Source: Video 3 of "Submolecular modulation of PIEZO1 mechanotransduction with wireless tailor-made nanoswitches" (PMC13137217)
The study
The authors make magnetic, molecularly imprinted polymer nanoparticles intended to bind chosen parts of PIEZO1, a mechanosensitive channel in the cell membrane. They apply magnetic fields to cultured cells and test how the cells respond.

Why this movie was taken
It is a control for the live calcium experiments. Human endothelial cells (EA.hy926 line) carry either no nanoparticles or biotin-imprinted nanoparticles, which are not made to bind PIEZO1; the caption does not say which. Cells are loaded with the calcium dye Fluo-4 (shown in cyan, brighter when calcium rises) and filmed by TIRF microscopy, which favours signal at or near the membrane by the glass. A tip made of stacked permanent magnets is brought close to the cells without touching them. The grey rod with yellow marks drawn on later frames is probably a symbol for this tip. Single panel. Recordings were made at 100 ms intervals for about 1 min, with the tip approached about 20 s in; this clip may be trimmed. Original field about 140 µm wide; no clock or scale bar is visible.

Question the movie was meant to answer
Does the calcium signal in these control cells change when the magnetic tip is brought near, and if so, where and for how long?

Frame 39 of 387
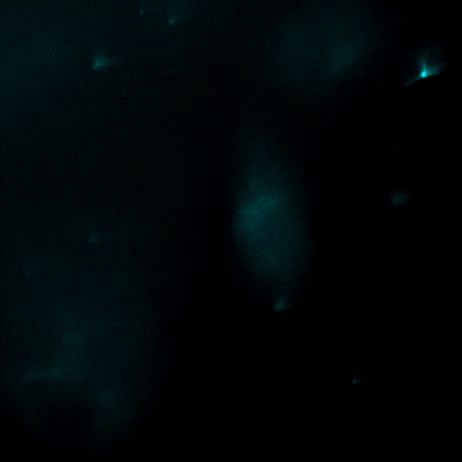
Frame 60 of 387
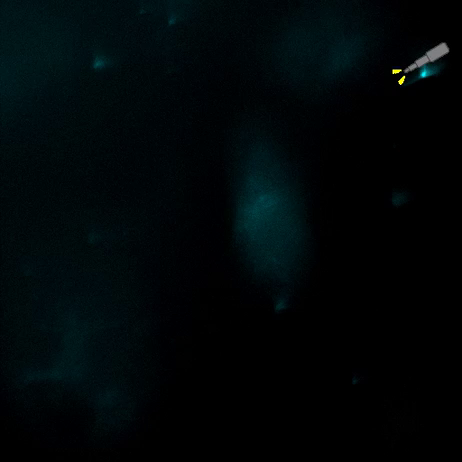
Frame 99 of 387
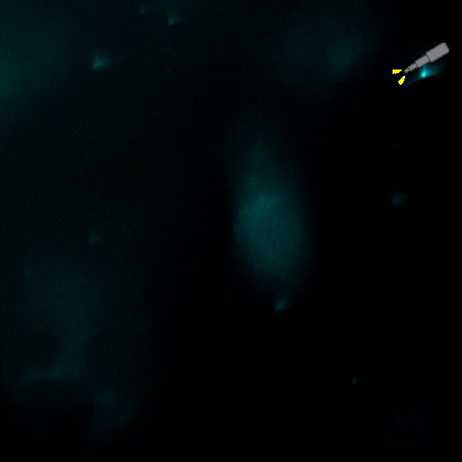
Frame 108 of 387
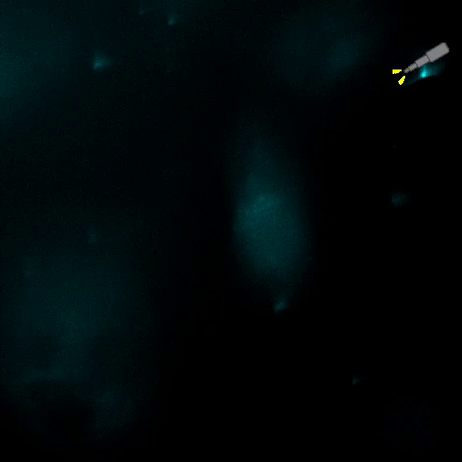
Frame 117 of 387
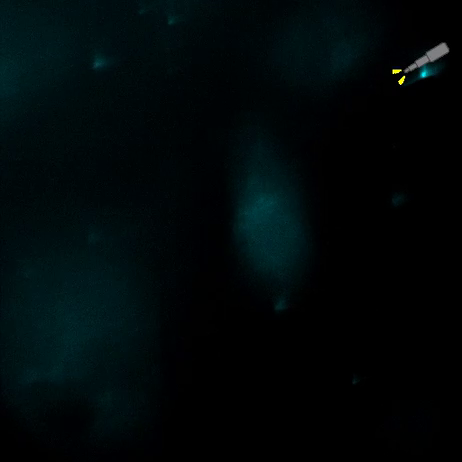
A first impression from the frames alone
Control cells start calcium rises before the magnet symbol and crest after it, which could pass for a response. Seen: the elongated cell's upper taper turns up before frame 39, and the upper-left cell also starts to rise before the symbol at frame 60. Both crest near frames 93-100 without a jump at the symbol, then rise again with the symbol unchanged. Inference: comparing mean signal before and after the tip would score these cells as responders. With cycles of about 63-71 images and only 20 images before the symbol, the baseline is shorter than one cycle, so one trace cannot separate response from rhythm.

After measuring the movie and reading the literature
Two control cells rise before the magnet mark
In the paper's one control movie, calcium in two of four visible cells was already climbing about nine images before the magnet symbol appears, so the symbol did not start those two rises, but whether the cause is a natural rhythm or unmarked movement of the tip cannot be tested with the movies supplied.

Two of the four cells in the control movie were already gaining calcium signal before the magnet symbol appears. What caused this is untested: there is no recording of this field without the magnet, no sham tip and no log of the tip's position.

The file holds 129 distinct images, each repeated three times, and the symbol enters at image 20, frame 60. Fits restricted to earlier images put the upturn of the elongated cell and the upper-left cell near image 11, about frame 34, in every colour channel. Neither shows a clear step at the symbol, though the lower body runs slightly above its earlier slope. They crest near frames 91-100 and climb again about 60 images after the first upturn, with the symbol unchanged. The lower-left cell is falling at the first image and cycles later; the top cell only fades.

Nothing moved in the field before the symbol. Cycling already under way is the best reading, at about 55%. Against it, only two cycles are seen, two cells turn within an image of each other, and the second upturns coincide with a 2-pixel displacement of the field near image 70. Unmarked tip handling is a serious rival: in Video 2 the field moves some 15 images before its symbol, and three of five cells there drift gently upward before it.

No cell of the 11 measured in the two targeted movies makes a strong climb before the symbol, and all climb afterwards. The finding therefore does not overturn the paper's main contrast.

The methodological claim has to shrink. The paper sets its baseline at the moment of stimulation. By that rule the elongated cell gains 12-13% and fails the 20% threshold; the upper-left cell reaches 20-21% but is cut by the frame edge. The lower-left cell gains 113%, a rise that begins after the symbol and is matched by only 12-16% of random start times. My regions differ from the paper's and the display clips black, so percentages are approximate. The baseline is still too short to separate rhythm from response.

The paper reports a brief control response, cites Video 3 and admits possible probe effects. Fig. 4 plots nothing before time zero and lists no unstimulated no-particle or BINP group. The Word supplement's images could not be opened. The nearest opened paper, PMC5352684, already warns that sporadic calcium changes can pass for magnetic responses. Only this instance, in two cells, is new.

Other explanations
1. Unmarked tip handling before the symbol (approach, fluid movement, field); about 33%. For: in Video 2 the field starts moving at image 11-12, some 15 images before its symbol, and three of five cells there drift upward before the symbol, so a symbol need not mark first disturbance; near-synchronous first upturns in Video 3; second upturns at the displacement. Against: no displacement or clear light flash before the Video 3 symbol; the lower-left cell was past a peak at image 0.
2. Genuine response to the tip at the symbol; about 5% as the start of these two rises, since they precede it. Not excluded as an added push in the lower body, nor for the lower-left cell, which climbs 113% after the symbol.
3. Focus, illumination or codec artefact; about 7%. Images 9-11, 20, 60 and 111 show blue rising while green falls, which looks like key frames; leaving 9-11 out does not remove the upturn. Focus could add to the second rise, though the top cell and haze stay flat across the displacement (top 17.5, 17.2, 17.2; haze 5.7, 5.6, 5.8).
4. After-effect of an earlier run: fields were filmed with and without the magnet, order not stated in passages read. Cannot be tested; shares the remaining weight with the inference above.

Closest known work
Nearest opened: PMC5352684, MagR alone is insufficient. Same: calcium fluctuations unrelated to the magnet, present in some cells even with the field removed, with a warning not to take them as magnetic responses. Different: HEK cells and neurons, MagR, and true no-field recordings. What is left as new is only the instance: two cells in the control movie of this PIEZO1 nanoswitch paper.
PMC13137217 (source, opened): same cells and transient, presented as occurring under the magnet.
PMC8479696 (opened at terms): responders defined against baseline SD; no matching case.
PMC6685976 (abstract; opened, only references returned): local Piezo1 flickers without external force.
PMC10863159 (opened): EA.hy926 calcium; no passage on unstimulated oscillation returned.
PMC8392012 (abstract only): magnet platform with sham trials.

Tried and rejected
Claim that both cells would pass the paper's rule: came out against. With F0 at the symbol the body gains 12-13% (fails 20%), the taper 2-3%; upper-left 20-21% is borderline and cut by the frame edge, so excluded under the paper's rule. F0 at image 12 would give 32-33%.
Pseudo-approach test: gain at the real symbol is matched or beaten by 49-54% of start times (body) and 41-51% (upper-left), but only 12-16% for the lower-left cell. Overlapping windows in one record; descriptive, not p values.
Stray light as tip marker: Videos 1 and 2 flash strongly on the symbol image (median 149 and 45); Video 3 does not, so its tip time is unverified.
Drift as cause of the first rise: rejected. 
Same hinge test in every cell of all movies: hinges near 9-11 also occur in Video 1, but toward decline, so a hinge alone is not evidence; the upward slope is.
Time calibration from spike spacing in Fig. 4Aii: suggests 100 ms per image, offsets did not align, not relied on.

